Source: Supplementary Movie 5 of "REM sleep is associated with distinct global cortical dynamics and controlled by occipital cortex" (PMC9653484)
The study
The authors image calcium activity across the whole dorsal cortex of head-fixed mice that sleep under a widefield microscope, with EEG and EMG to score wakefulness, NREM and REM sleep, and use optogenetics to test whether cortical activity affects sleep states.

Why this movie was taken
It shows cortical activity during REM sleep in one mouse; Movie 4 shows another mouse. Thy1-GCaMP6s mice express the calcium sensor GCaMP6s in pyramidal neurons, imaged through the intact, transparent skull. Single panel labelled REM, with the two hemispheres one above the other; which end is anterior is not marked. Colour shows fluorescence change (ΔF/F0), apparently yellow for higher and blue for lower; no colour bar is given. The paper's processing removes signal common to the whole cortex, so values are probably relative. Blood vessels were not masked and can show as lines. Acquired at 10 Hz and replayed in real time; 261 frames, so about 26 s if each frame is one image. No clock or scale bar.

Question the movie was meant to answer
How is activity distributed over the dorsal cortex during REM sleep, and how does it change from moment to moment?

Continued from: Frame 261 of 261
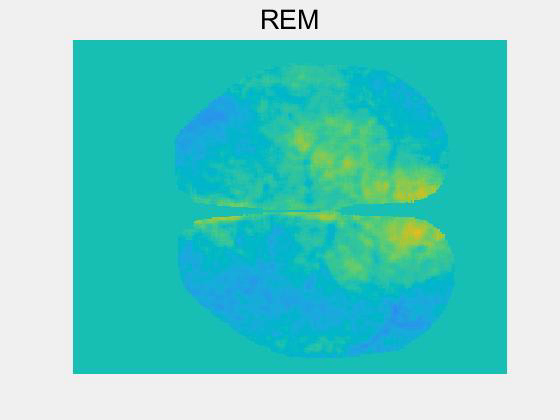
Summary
In REM sleep, cholinergic and other ascending drive is known to keep cortex activated while muscle tone is suppressed. In this movie, pyramidal populations report that activation unevenly through GCaMP6s. Occipital and medial posterior cortex, probably including retrosplenial cortex, repeatedly leads. It surges briefly at about 0.8 to 1 s, strongly in two pulses from 1.7 to 5 s with cores lasting to about 7.5 s, then near 8.8 s and, more weakly, 12 to 15.4 s. The longest surge builds from 16.5 s, peaks near 21.3 s and fades with a small rebound near 24.5 s. Changes in the retrosplenial strip lead those in lateral occipital cortex by about 0.1 s on average. The lead is clearest in the fifth surge, where the strip is already strong before lateral occipital cortex switches on near 17.8 s. The hemispheres usually rise together but swap dominance, fitting shared drive with changing local weighting; its thalamic or hippocampal source is a guess. Hippocampal and retrosplenial theta interact most during phasic REM in rats [PMC8219679]. Parietal and probably somatosensory populations join for shorter periods, often on one side, as near 10, 16 and 23.7 s. Frontal cortex is relatively active at the start but mostly low afterwards. By 26 s the posterior cores are weak and parietal foci are modestly active.

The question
The movie answers the question largely. Activity is concentrated in occipital and medial posterior cortex, and it fluctuates over tenths of a second to several seconds rather than staying fixed. The retrosplenial region stays above the cortical average throughout, while lateral occipital cortex is above it about 60% of the time and frontolateral cortex hardly ever. Frames 50 and 200 show the bias most strongly, frame 137 shows it confined to medial cores, and frame 261 shows a flatter map with parietal foci. Frame 1 shows that frontal cortex can also be relatively active. The map's average hardly moves, as expected after removal of the cortex-wide signal, so "low" is relative; display saturation hides the peaks of the second and fifth surges. Areas are inferred without an atlas. This movie alone cannot show that the pattern is specific to REM, but the paper's other movies support it: another mouse has the same bias in REM, and in recordings that change state the retrosplenial region is near average in wakefulness or NREM and high in REM.

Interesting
First, vessels stand out as dark during the large surges (frames 50 and 200) but nearly vanish in 137 and 261, where the midline edge brightens. The two changes follow each other closely, so the removed common signal is probably larger during surges, part of the frontal fall is probably created by subtraction, and the "cingulate" strip I proposed is probably sinus or edge signal. In the paper's wake recording the same midline line is the brightest structure. Confidence is fairly high for the strip, moderate for the frontal fall. Plotting the common signal, masking vessels and correcting haemodynamics would test this.

Second, parietal foci recur at nearly the same site in one hemisphere (frames 50 and 200), following occipital activation once and preceding its rebound once. This may be a higher visual or parietal node with its own input. Recurrence is fairly certain, its identity uncertain. Retinotopic mapping, lag analysis and local silencing would help.

Third, compact central foci switch sides without simultaneous partners; the one near-mirror pair, near 16.7 and 17.6 s, is separated by about 0.9 s. They could reflect twitch feedback or independent thalamic drive. One-sidedness is fairly certain, its cause unknown. Whisker and limb video, sensory mapping and thalamic recording or silencing could separate these.

